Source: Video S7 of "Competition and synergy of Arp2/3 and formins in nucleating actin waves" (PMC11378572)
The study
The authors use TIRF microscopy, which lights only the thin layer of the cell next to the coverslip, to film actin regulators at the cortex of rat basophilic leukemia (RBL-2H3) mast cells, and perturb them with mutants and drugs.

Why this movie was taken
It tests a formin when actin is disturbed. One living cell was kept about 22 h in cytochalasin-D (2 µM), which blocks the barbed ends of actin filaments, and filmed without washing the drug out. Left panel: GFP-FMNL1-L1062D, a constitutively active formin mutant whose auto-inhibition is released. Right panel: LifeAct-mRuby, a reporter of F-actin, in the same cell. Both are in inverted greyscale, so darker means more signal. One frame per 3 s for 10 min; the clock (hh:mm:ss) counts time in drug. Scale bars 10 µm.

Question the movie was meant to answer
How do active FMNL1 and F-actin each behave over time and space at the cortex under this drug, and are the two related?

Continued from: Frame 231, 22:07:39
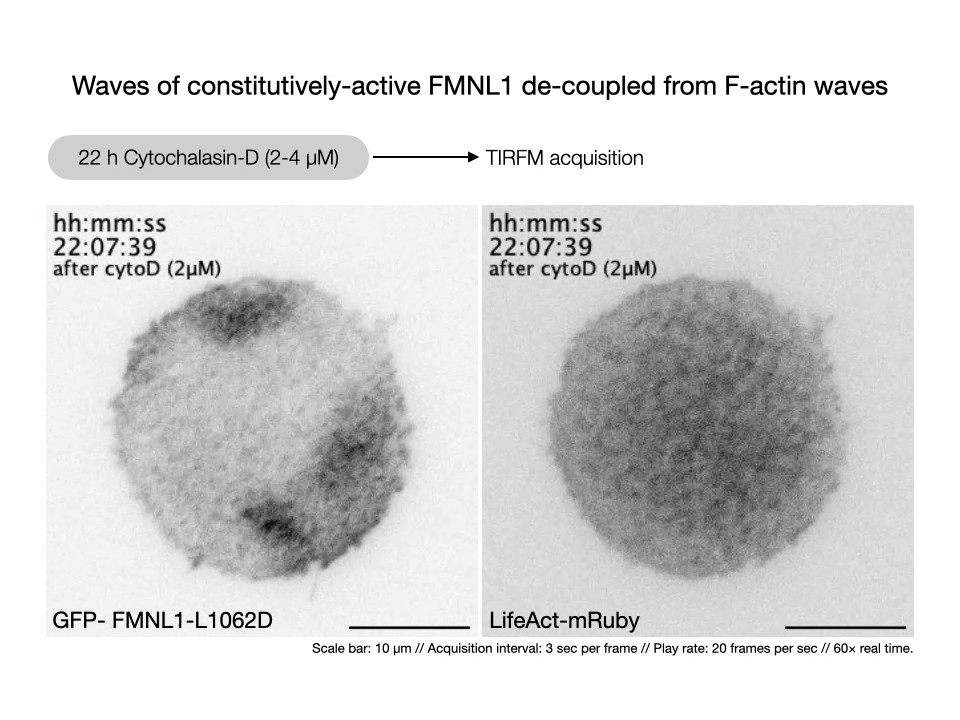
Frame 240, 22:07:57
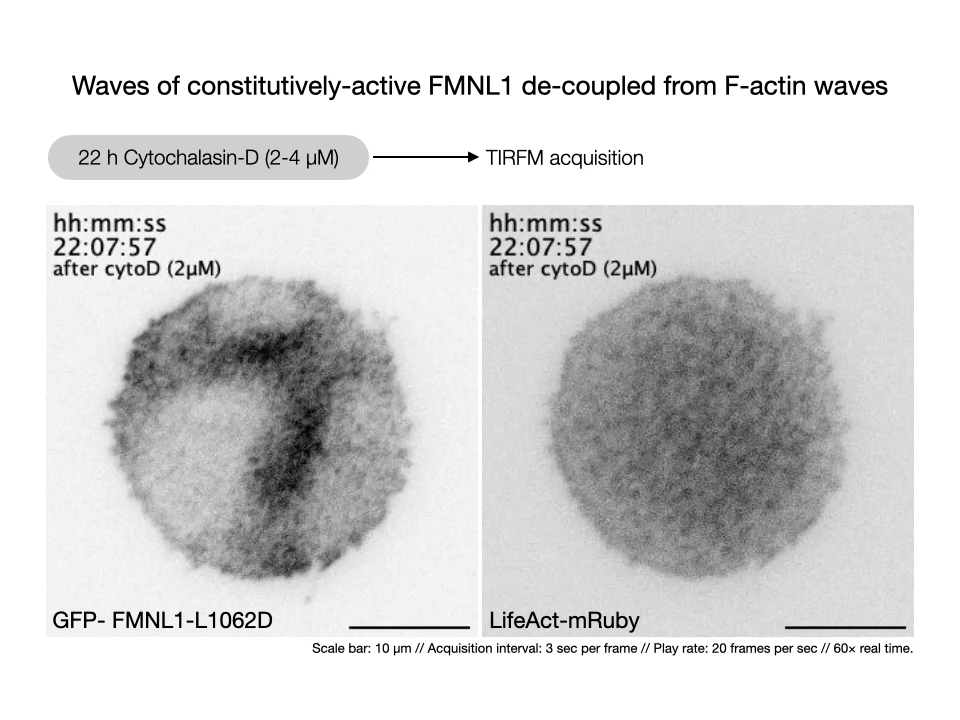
Active FMNL1's two margin triggers have grown into full fronts and joined into one bent wave. The top patch spread along the edge into a band roughly 14 µm long by 22:07:48, with a clear gap still separating it from the other front, which supports an independent trigger. The two lobes opposite merged again by about 22:07:45, so their separation was only transient unevenness within one front. That front then sharpened and advanced at roughly 0.3 µm/s, while the top band moved inward more slowly.

From 22:07:51 FMNL1 filled the gap, and by 22:07:57 the bands form a continuous corner. They meet side by side while both face rested cortex, so they join rather than extinguish, as at 22:03:48. Recruitment also extends down the margin beyond the top band, leaving a depleted area enclosed on three sides. If that cortex has recovered, the corner should advance fastest into it. Behind both bands FMNL1 is thinning, in keeping with brief binding.

LifeAct shows neither band nor corner, so this joining also has no visible F-actin counterpart beyond a difference of about 3% between crossed and waiting cortex.

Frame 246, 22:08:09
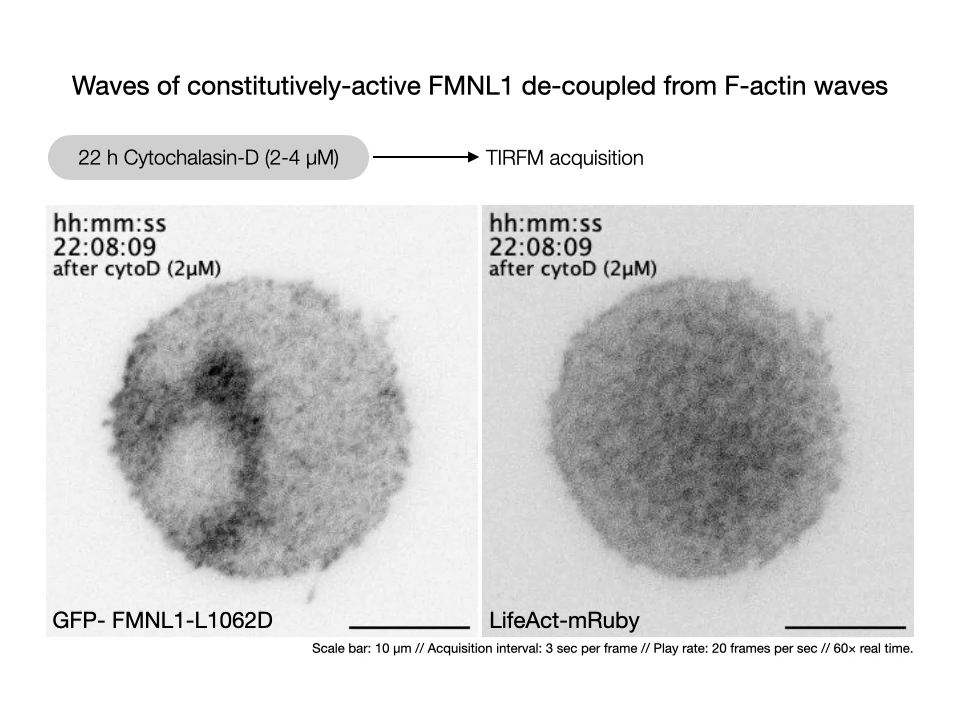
Active FMNL1 is closing in on the last rested cortex. The bent wave now nearly encircles the depleted area, which shrank from roughly 12 µm across to 7-8 µm. The inner corner advanced at about 0.4 µm/s while the leading edge of the stripe beside it slowed to about 0.1 µm/s, supporting the prediction that cortex triggered from two sides fires sooner. At the stripe's other end, FMNL1 spread along the lower margin, helping to enclose the area.

FMNL1 left the back of the stripe faster than the front advanced, so the stripe thinned and more than half of the cell is now cleared. Release seems to keep its usual timing while new recruitment slows, perhaps because the cortex ahead is not fully recovered. FMNL1 stays densest in the corner patch. If the converging fronts leave refractory cortex behind them, they should extinguish when the area fills.

LifeAct shows neither the ring nor the depleted area as visible structures; it is only about 2-4% lower in the waiting cortex than in the cortex just crossed. The convergence thus has no F-actin counterpart of matching strength.

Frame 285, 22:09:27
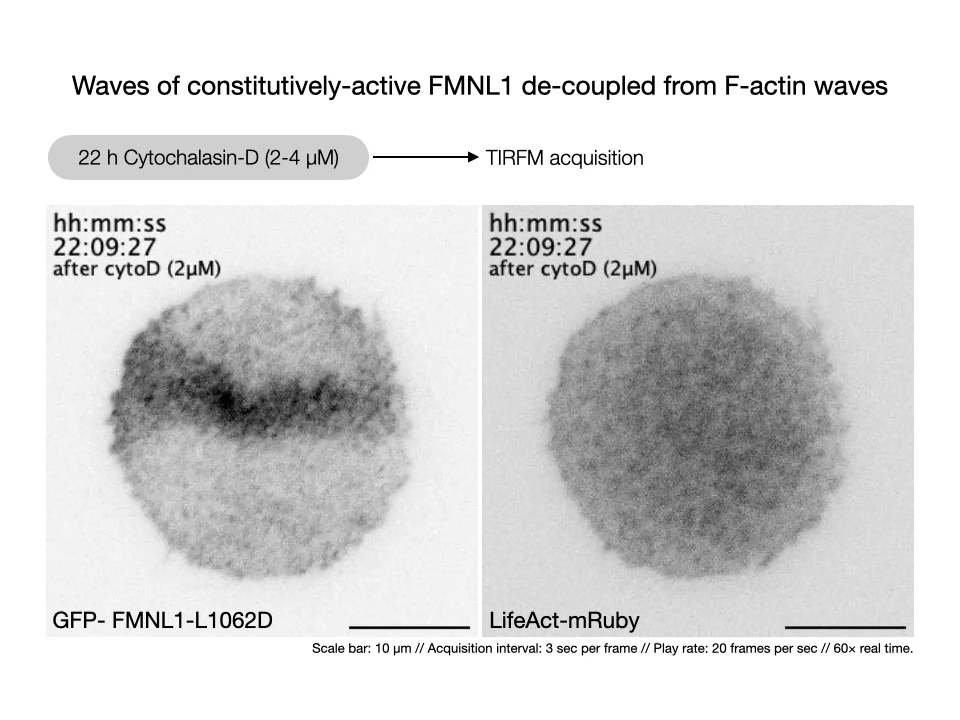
Active FMNL1 has finished one wave and relaunched another from a survivor at the margin. The enclosed area filled by about 22:08:20 and had mostly emptied by 22:08:27, supporting the prediction that converging fronts extinguish. An arc persisted on the adjacent edge, faded as it shifted toward the top, then became a dense inward-moving patch by 22:09:00.

A second focus started at the opposite margin, dipped inward, then followed the edge to the bottom. At 22:08:54-22:08:57 it was briefly denser than the top patch, yet it died by about 22:09:06. So early density does not decide which focus launches a wave: that cortex may have been less excitable, or the top front may have outcompeted it for FMNL1.

The winning front advanced at 0.2-0.3 µm/s and now spans the cell. Its flank reached the side margin at 0.6 µm/s or more, so cortex there probably fired nearly in step. That margin was dense at 22:08:36, implying recovery within about 50 s. The cycle is thus probably set by both recovery and surviving triggers.

LifeAct shows no matching stripe, only a rise of about 3% behind the front, so FMNL1 again relaunches without a strong F-actin wave.

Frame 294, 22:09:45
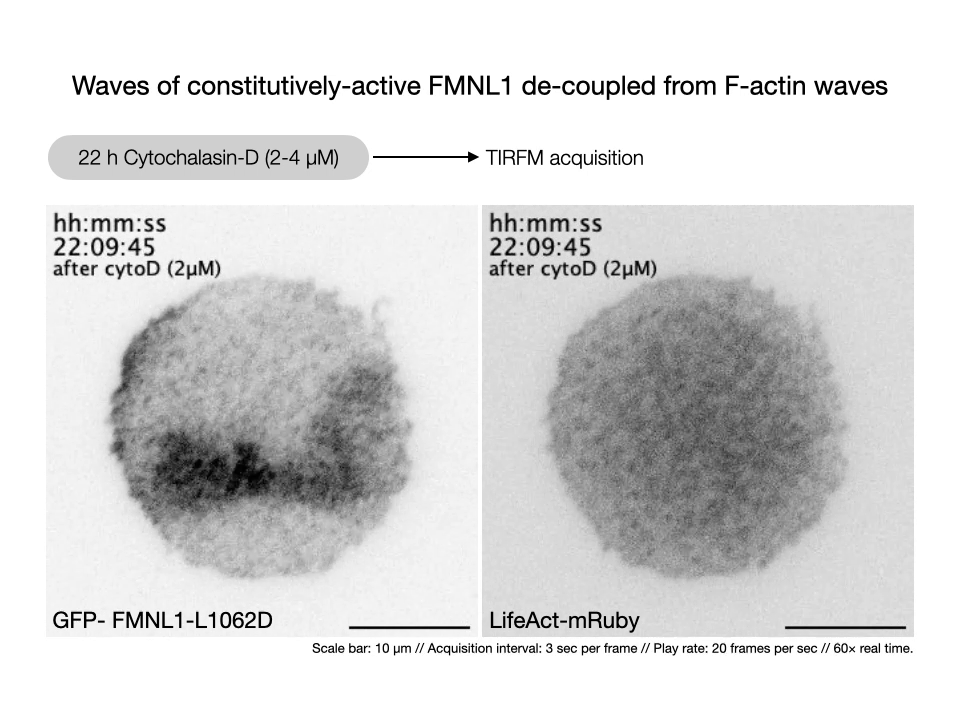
Active FMNL1 is carrying its wave toward the last strip of cortex it has not crossed. The leading edge advanced about 6 µm in 18 s, again roughly 0.3 µm/s, leaving only a strip about 5 µm deep before the opposite margin. Part of that strip held the focus that died about 40 s ago, so it may still be recovering. FMNL1 was released across most of the centre behind the front, but clearance at the two ends is unequal.

At one flank, FMNL1 left the inner cortex and remains as a thin rim along the edge. Such rims have both faded and seeded later fronts, so its fate is open. At the other flank, the band lags and widens: recruitment strengthens from about 22:09:39, and its rear edge stays put or creeps slightly backward. That end is probably firing late or beginning to curl into recovering cortex, so the brief, roughly 14 s occupancy seen elsewhere may not hold there.

LifeAct shows no band, rim or lagging flank; crossed cortex is only about 2-3% richer in LifeAct than the strip ahead.

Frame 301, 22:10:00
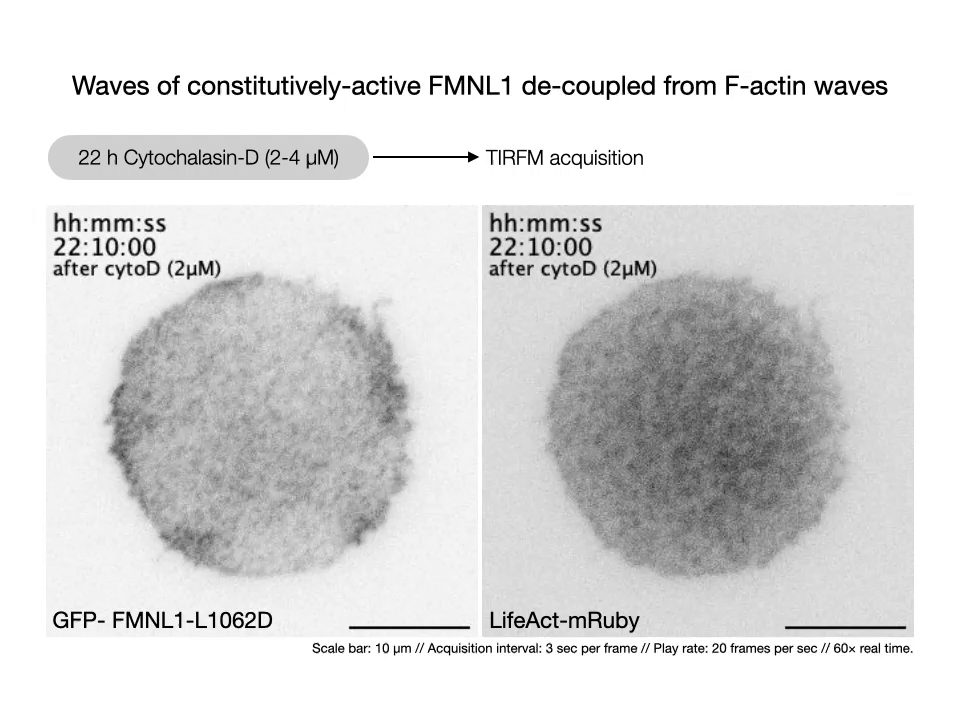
Active FMNL1's wave has collapsed short of the far margin, and the cortex now holds only scattered edge remnants. The band thinned from 22:09:48, broke up by 22:09:54 and was almost gone 3 s later. Most of the strip ahead never became dense: a focus died near that margin about 45 s earlier, and the cortex there was probably still refractory.

The lagging flank did not curl inward. It shrank to a patch that moved out to the adjacent margin and spread into an arc along it. The opposite rim persists, now densest further down the edge, and two small remnants sit where the band's ends met the margin. Any of these might seed another wave.

LifeAct stays mottled through the collapse and remains about 2% higher where the band has just passed. In this cell, active FMNL1 thus repeatedly starts, propagates and extinguishes waves with only a faint LifeAct change trailing them, favouring upstream membrane signalling as pacemaker. Residual F-actin remains, so this shows uncoupling from strong actin waves, not independence from actin.

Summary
Active FMNL1 behaves as a cytosolic protein repeatedly recruited to and released from an excitable cortex. In this drug-treated mast cell, its fronts usually travelled at about 0.3 µm/s, and each spot held FMNL1 above half its peak for about 15 s. A band crossed the centre around 22:00:48 and gave way to two fronts by 22:02:12. These collided and mostly extinguished around 22:02:27, leaving the dense patch at 22:02:36. Recruitment nearly died out by 22:03:18, then rebuilt into a stripe that crossed the centre at 22:04:09 and vanished by 22:04:54. A new wave appeared at the margin by about 22:05:12. Later waves joined from two sources (22:07:57), closed on an enclosed area (about 22:08:20), relaunched from a margin survivor (22:09:00) and collapsed to edge remnants by 22:10:00. Upstream membrane signalling, perhaps Cdc42, probably triggers each front and refractory cortex stops it. LifeAct stayed mottled and the cell stayed spread, but LifeAct rose by a few percent behind the fronts.

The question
Active FMNL1 forms recurrent travelling waves under cytochalasin-D, whereas F-actin forms no visible wave. The frames at 22:02:36, 22:05:27 and 22:07:57 show this best: dense formin patch, crescent and bent band, each without a LifeAct band. The two are not wholly unrelated, however. Averaged over the cortex, LifeAct dips by about 2% before a front and is about 2% above its local mean after it, lagging FMNL1 by roughly 12 s. In an untreated cell from the same study, LifeAct swings by about half of its signal within seconds of each Cdc42 wave, so what remains here is very small. The lag rules out simple bleed-through. It could be a residual F-actin response, or membrane movement trailing the wave, as membrane height does in stimulated RBL cells (PMC5762918). So the movie shows that strong F-actin waves are lost while formin waves persist; it does not show that FMNL1 is independent of actin. It has no untreated or washout comparison and does not identify the pacemaker. Companion movies help: active Cdc42 also travels in patches in drug-treated cells, and without drug this mutant travels as a band with Arp3 puncta trailing it.

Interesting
1. The faint LifeAct rise that follows each front is the least expected result. I am confident of the timing, which recurs in successive waves, less of its cause. Co-imaging a membrane marker or surface reflectance, with a LifeAct-independent actin probe, could separate residual actin from membrane movement.

2. FMNL1 fronts extinguish after meeting head-on (22:02:27-22:02:36) or closing on an enclosed area (22:08:20-22:08:27), but join when meeting side by side (22:03:48, 22:07:57). Head-on annihilation is also reported for RBL protein waves (PMC5762918). This suggests a refractory state that does not need strong actin waves. I am fairly confident of the behaviour, less of its cause. Optogenetic Cdc42 activation at set delays behind a front could measure recovery.

3. A given patch of cortex usually refires after about 2 min, yet margin cortex could refire within about 30-50 s (22:06:12, 22:09:24), and waves often restart from the margin (22:03:30, 22:05:12, 22:07:15, 22:09:00). Recovery may therefore permit firing while surviving edge triggers set its timing, perhaps because lipids, curvature or adhesion there lower the threshold. Confidence is low, with one cell and few cycles. Micropatterned cells with FMNL1 expression and Cdc42 activity varied could separate trigger supply, formin supply and recovery.

